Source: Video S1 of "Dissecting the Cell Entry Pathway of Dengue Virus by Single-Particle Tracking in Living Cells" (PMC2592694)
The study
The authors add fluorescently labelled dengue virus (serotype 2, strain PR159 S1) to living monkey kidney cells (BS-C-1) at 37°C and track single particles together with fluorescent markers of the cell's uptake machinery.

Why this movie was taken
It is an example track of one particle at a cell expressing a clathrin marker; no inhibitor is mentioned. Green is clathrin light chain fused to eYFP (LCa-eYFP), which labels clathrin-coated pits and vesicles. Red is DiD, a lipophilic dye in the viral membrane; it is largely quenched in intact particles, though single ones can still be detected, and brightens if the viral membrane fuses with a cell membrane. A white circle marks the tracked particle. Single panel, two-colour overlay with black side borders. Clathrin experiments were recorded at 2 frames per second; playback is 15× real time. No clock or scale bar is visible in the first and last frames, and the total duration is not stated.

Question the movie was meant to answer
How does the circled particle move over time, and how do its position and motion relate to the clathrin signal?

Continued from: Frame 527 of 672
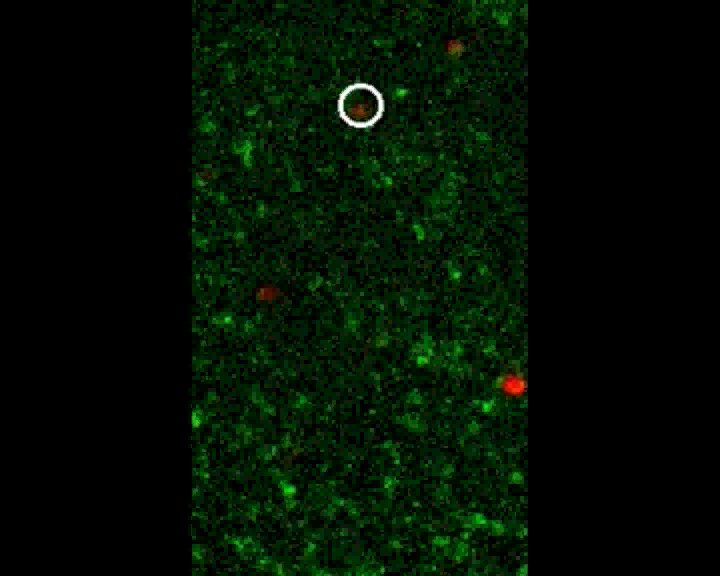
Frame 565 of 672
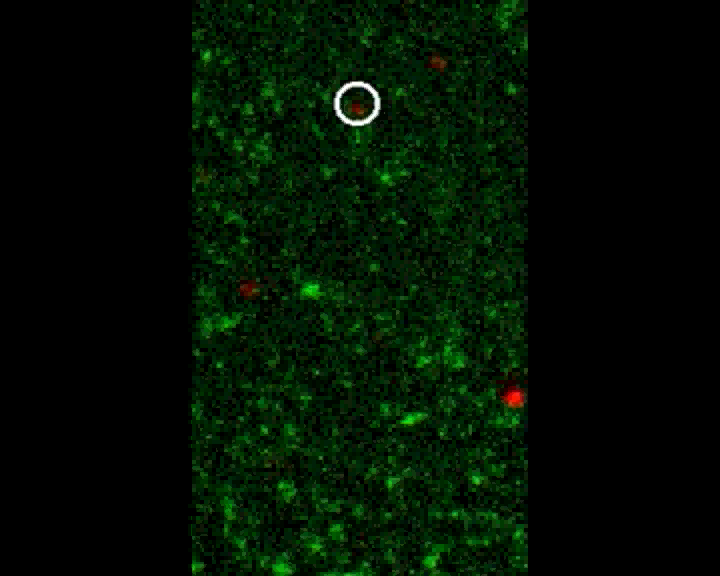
The dengue particle stays held and uncoated for another 19 s, so its near-arrest now exceeds four minutes, while the new pit beside it runs its course. That clathrin spot holds its place and stays bright for about 10 s, dims within 2 or 3 s, and leaves only a faint trace that comes and goes. Having been visible for roughly 20 s in all, it was probably a short-lived or abortive pit, though vesicle uncoating or loss of focus would look similar. The virion barely creeps meanwhile, and its own LCa-eYFP only flickers. Its DiD stays weak and compact, with no sign of fusion.

Coats still build elsewhere: a faint clathrin spot becomes bright and compact within the last 7 s near the faint DiD particle, which has crept away from it, and a diffuse patch farther off condenses.

The third particle creeps further inward and loses its LCa-eYFP overlap, supporting passing contact over capture. The bright particle makes one short step early, then mostly jiggles, without a coat travelling with it.

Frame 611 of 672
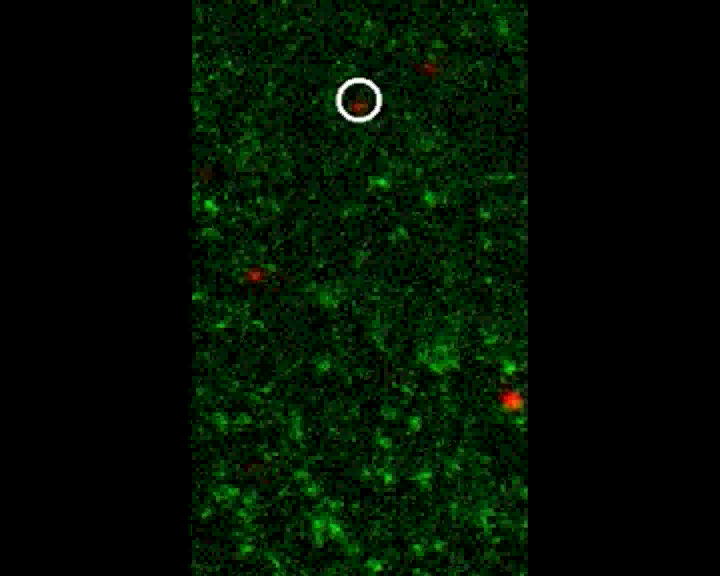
The dengue particle stays held and uncoated for another 23 s, taking its near-arrest to about four and a half minutes. It moves only slightly, late on, while the clathrin around it ends shifted a little the other way, so simple stage drift does not explain it. Its brief LCa-eYFP flicker does not grow, and its DiD stays weak and compact, with no sign of fusion.

Clathrin turnover is clearer elsewhere. The bright spot near the faint DiD particle weakens within about 8 s and then breaks into haze, by uncoating, disassembly or loss of focus. The faint particle wanders back and forth without reaching it. Farther off, an elongated patch rounds into a compact spot over about 8 s, then dims, as a maturing coat might.

The bright particle gains strong LCa-eYFP overlap for one sampled moment beside a pit, loses it as that pit fades, then partly regains it while barely moving. Renewed contact or a coat starting are both possible; only persistence and shared movement would show capture.

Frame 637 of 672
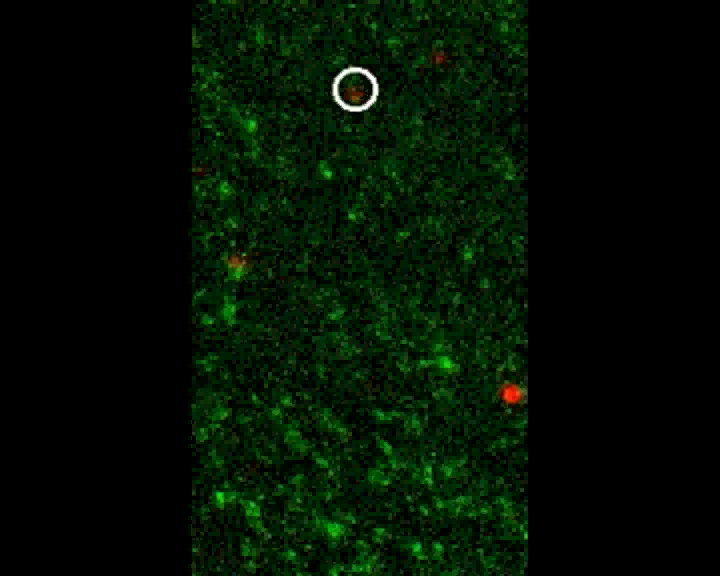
The dengue particle breaks its near-stillness with a small step. It barely moves for about 8 s, shifts within about 2.5 s, then settles. A clathrin spot on the side it leaves ends where it first appeared, and the bright DiD particle does not share the step, so the movement is probably the virion's own, perhaps a partial loosening of its tether. Weak LCa-eYFP overlaps the virion slightly more clearly after the step, but it remains near noise and far below a pit, so a coat starting is only a possibility. DiD shows no fusion-like brightening.

The nearest earlier pit disappears, while that newer spot weakens and recovers.

A dimmer DiD particle gains strong LCa-eYFP overlap midway, loses it, then regains it beside a clathrin spot while drifting. Repeated contact or an unsteady view of a coat both fit.

The bright particle loses its overlap and adjacent pits, favouring contact over its own coat. Nearby, a diffuse clathrin patch condenses, probably as a coat maturing.

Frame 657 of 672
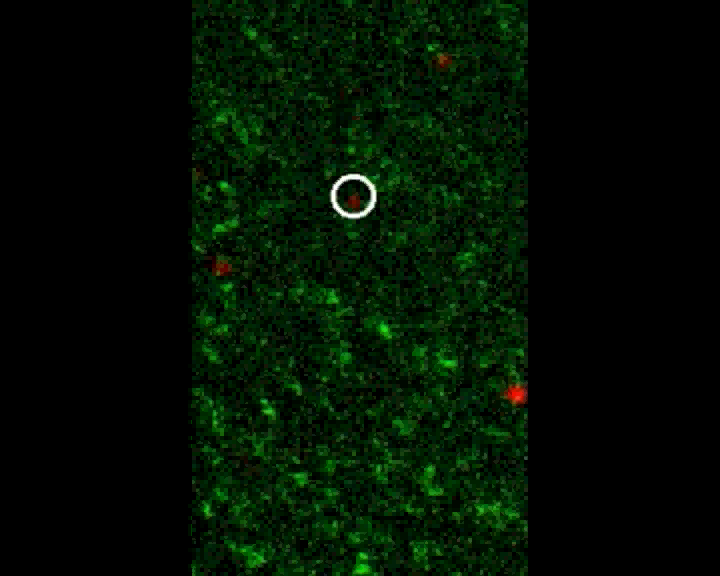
The dengue particle leaves the place it has held for almost five minutes. It shifts by small steps for about 8 s, then jumps far across the cell within about 1 s, while the other DiD particles stay near their places, so drift is not the cause. Its DiD vanishes from the old site and reappears with similar weak, compact brightness, so this is probably the same particle.

The clathrin signal that arrested it was lost long before, so the jump does not follow directly on uncoating. Uptake in that pit followed by a long wait in an uncoated vesicle, and then a short motor-driven run, would fit. So would a virion still on the surface whose last tethers let go, allowing rapid diffusion or brief release and rebinding; one step cannot decide. LCa-eYFP is at background before the jump, and none is convincing afterwards. A clathrin spot along its general direction fades just before the jump, so arrival did not mean a second capture. There is no sign of fusion.

The dimmer particle loses its overlap and drifts away, favouring passing contact. A clathrin pair elsewhere brightens and then disperses.

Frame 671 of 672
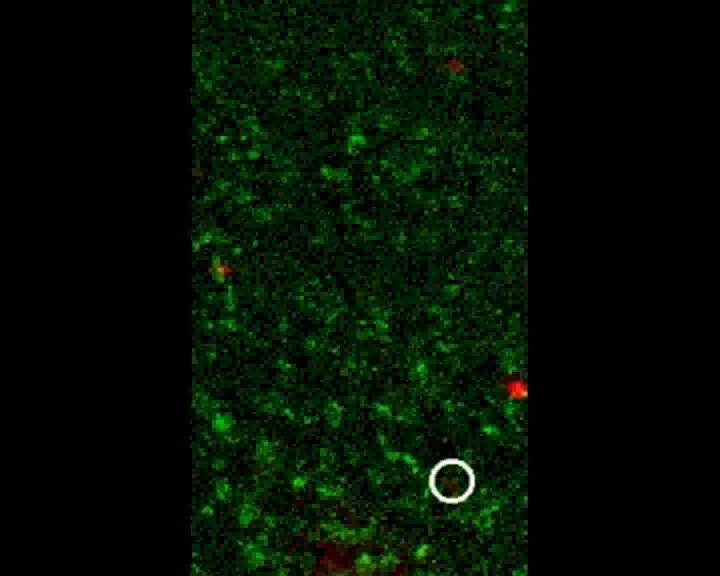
The dengue particle pauses for about 3 s after its jump, then sets off again across the cell, covering about half the length of the visible field in the last 4 s or so. Its steps keep roughly one direction but vary in length, and the path bends near the end. The circled DiD is faint and smeared, less than half as bright as during the pause, so the later track is less certain. This sustained run slightly favours directed transport, as expected of a virus-bearing vesicle carried inward after uptake, although fast diffusion on a loosened tether, or release into the medium with loss of focus, would also fit. Stationary neighbouring particles rule out drift. The virion passes through clathrin-bearing regions without gaining a lasting LCa-eYFP spot. Its one sustained clathrin association ended nearly four minutes earlier, so entry is not settled when the movie ends.

A large DiD clump, preceded by faint haze, flares nearby and fades to haze within about 1 s, as passing debris would; the dimming virion gives no sign of fusion. The dimmer particle, still almost stationary, regains strong LCa-eYFP at one edge, which could be contact with a pit or a coat starting.

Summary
The BS-C-1 cell keeps building and losing clathrin coats, and the tracked dengue virion meets one of them. Times assume 2 frames per second (about 336 s in total). From about 6 s to 35 s the virion wandered irregularly, as expected if mobile attachment molecules carried it, and gained no clathrin. At about 35 s it stopped where a pre-existing, weakening pit had drifted. LCa-eYFP then appeared on it, peaked at about 46 to 52 s at the level of an ordinary pit, and declined slowly until it was gone by about 100 s. DiD bleed-through does not explain this, because the same DiD brightness gave no such signal before.

As the clathrin disappeared, the tracked spot's DiD halved and a second particle of similar brightness moved away, so two virions had probably been together. The circled one then stayed nearly immobile, without clathrin, until a small step near 315 s; much of its slow creep was drift. At about 328 s it jumped far across the cell, paused, then ran in roughly one direction until the end. Its DiD never showed an abrupt lasting rise, so no fusion was seen.

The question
The movie largely answers it. The motion has four phases: irregular wandering (frames 13–69), arrest with clathrin (71–190), near-arrest without clathrin (about 197–655), then a jump and a roughly directed run (657–671). Arrest and clathrin gain coincide, and the pit can be followed into the stopping site (frames 39–93), so diffusion into a pre-existing pit fits best. That is how dengue virus is described in other work (PMC2947997). A new coat starting right beside the fading pit is not wholly excluded.

The outcome is less certain. Clathrin lasted about a minute, similar to an ordinary pit (PMC2731173), but it faded gradually without an inward or sideways step. Uptake with loss of the coat, an abortive pit and slow loss of focus all remain possible. After the separation, it is also unknown which particle had been in the coat. The late run came about 230 s after clathrin was lost, on a faint, smeared final track.

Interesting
1. The virion passed or neared several pits before one arrested it, and that one was already losing clathrin. LCa-eYFP then rose again with the virion in place. The rise is well supported; that the virion stabilised the pit is a guess. Testing: co-image the adaptor AP-2 and dynamin, and compare with randomised particle positions.

2. One tracked spot apparently separated into two particles just as clathrin was lost (frames 191–211). The conserved DiD makes this fairly strong; a chance passing particle is possible. Testing: label virions in two colours and look for mixed spots that separate.

3. The long wait between clathrin loss and the fast run is well measured, its cause is not. The virion could have sat in a vesicle before microtubule transport, or stayed on the surface and come loose. Testing: add nocodazole, label microtubules and Rab5, and use an acid wash or antibody accessibility to separate surface from internal virions.

4. Other DiD particles touched clathrin spots for seconds at a time and left again (for example frames 621–641). Failed captures, chance contact and changing focus all fit. Testing: TIRF imaging of clathrin with dynamin.

